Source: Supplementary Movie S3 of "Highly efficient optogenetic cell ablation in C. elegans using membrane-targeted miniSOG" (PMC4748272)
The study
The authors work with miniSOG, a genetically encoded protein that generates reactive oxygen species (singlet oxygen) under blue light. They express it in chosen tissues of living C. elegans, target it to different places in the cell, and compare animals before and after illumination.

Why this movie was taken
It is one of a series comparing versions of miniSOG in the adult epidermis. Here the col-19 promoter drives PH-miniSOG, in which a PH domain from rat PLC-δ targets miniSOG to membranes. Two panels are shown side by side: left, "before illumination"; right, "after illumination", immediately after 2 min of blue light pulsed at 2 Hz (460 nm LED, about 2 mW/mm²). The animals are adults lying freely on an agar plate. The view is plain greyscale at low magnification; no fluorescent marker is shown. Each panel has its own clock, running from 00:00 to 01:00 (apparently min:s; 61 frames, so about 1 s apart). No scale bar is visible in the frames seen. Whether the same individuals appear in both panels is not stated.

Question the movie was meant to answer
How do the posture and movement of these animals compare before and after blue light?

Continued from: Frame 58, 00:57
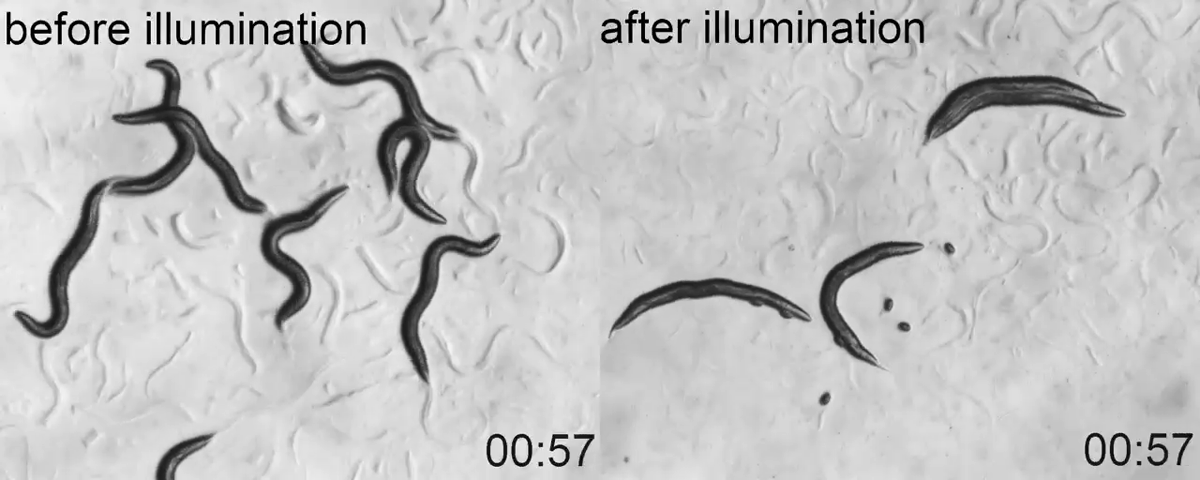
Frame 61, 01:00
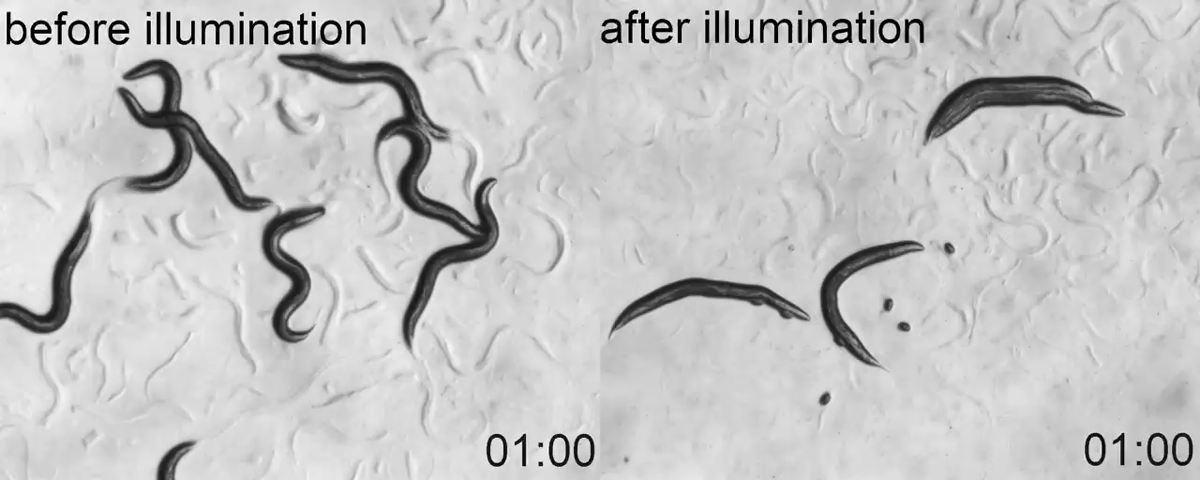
Before illumination, the motor circuit still drives fast, flexible crawling. The turning animal completes its omega turn: its head runs out of the loop with a fresh bend and meets the former edge adult by 01:00, while its tail slides out along the groove. That neighbour keeps going forward, hooking its head to alternate sides. The central adult slips back along its bends, its thin, whip-like end (probably the tail) leading and curling, so its reversal is now clear. The adult that left the broad form at the left has pulled free and crawls away.

After illumination, the far pair shows only a slightly sharper shoulder near one end; the other two hold their arcs with faint flexing. Across the minute, the pair twice passed a slow bend along part of its length and ended about a tenth of a body length from where it began, while the arced adults twitched in place. That fits severe, uneven loss of propulsion rather than total paralysis, probably from epidermal membrane injury, but whether turgor, muscle support or neural drive is the limiting step remains unresolved.

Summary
*C. elegans* crawls when motor neurons drive alternating dorsal and ventral muscle contractions along the body. Turgor, cuticle and the epidermis that anchors the muscles turn that force into thrust. Before illumination, this system works throughout: one adult enters with bends nearly fixed on the agar (00:13-00:15) and passes a bend along most of its body in about four seconds, roughly a fifth of a body length per second (by 00:19). The animals also reverse and turn (00:23-00:28). Three switch direction almost together (00:32-00:35), and two make probable omega turns (about 00:39-00:46 and 00:50-01:00).

After illumination, two adults stay in their arcs and only twitch: faint kinks, usually less than a third of the body's width, last a second or so, and one tapered end kinks sharply at 00:53. In the dark form that is probably two animals, two shallow bends form near one end, move partway along and fade (00:00-00:28 and 00:26-00:50). They advance at about 0.01-0.03 of the pair's length per second, while the pair slips in small steps the opposite way, about a tenth of a body length in all. Singlet oxygen probably injured epidermal membranes, but the failing step between membrane damage and lost thrust is not visible.

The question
The movie answers the descriptive question clearly. Before illumination, the adults hold alternating bends, crawl, reverse and turn; 00:00, 00:15, 00:28 and 00:46 show their changing positions. After illumination, two adults keep single arcs in the same places from 00:00 to 01:00, and the probable pair passes slow, incomplete waves with little travel. They are severely impaired and effectively immobile, but not completely paralysed.

The movie only partly addresses cause. It shows no miniSOG-free animals under the same light, no later recovery and no marker of damage. In the companion movie of untargeted miniSOG in the same tissue, animals crawl normally after blue light, which argues against light alone or any epidermal miniSOG being enough; its light dose is not stated, so the comparison is incomplete. Few animals appear, and whether they are the same individuals is unknown. Epidermal membrane injury is therefore probable, not demonstrated.

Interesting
First, the probable pair still propagates bends, roughly ten times more slowly than an animal before illumination, and each dies out midway (00:16-00:24, 00:37-00:46). A motor rhythm may survive while its speed, depth and reach fail. I am confident that the bends travel, but unsure whether both animals drive them or one carries the other, and why they are slow. Muscle calcium imaging with curvature tracking would show whether neural drive or mechanical output fails; directly activating muscle with a red-shifted channelrhodopsin would test the body wall.

Second, impairment is uneven: the arced adults twitch in place while the pair bends more deeply. miniSOG level, light dose or contact may differ. Confidence is moderate, given so few animals. Isolated animals, measured for expression and given graded light, would test this.

Third, egg-sized ovals lie near the C-shaped adult, and bumps on both arced bodies persist throughout. Illumination might have provoked egg release or damaged the body wall, but both features are already present at 00:00, so confidence is low. The arced bodies are as long and thick as adults before illumination, so no gross loss of volume is seen. Filming during illumination and high-magnification imaging with a membrane-leak dye would distinguish laid eggs from damage.

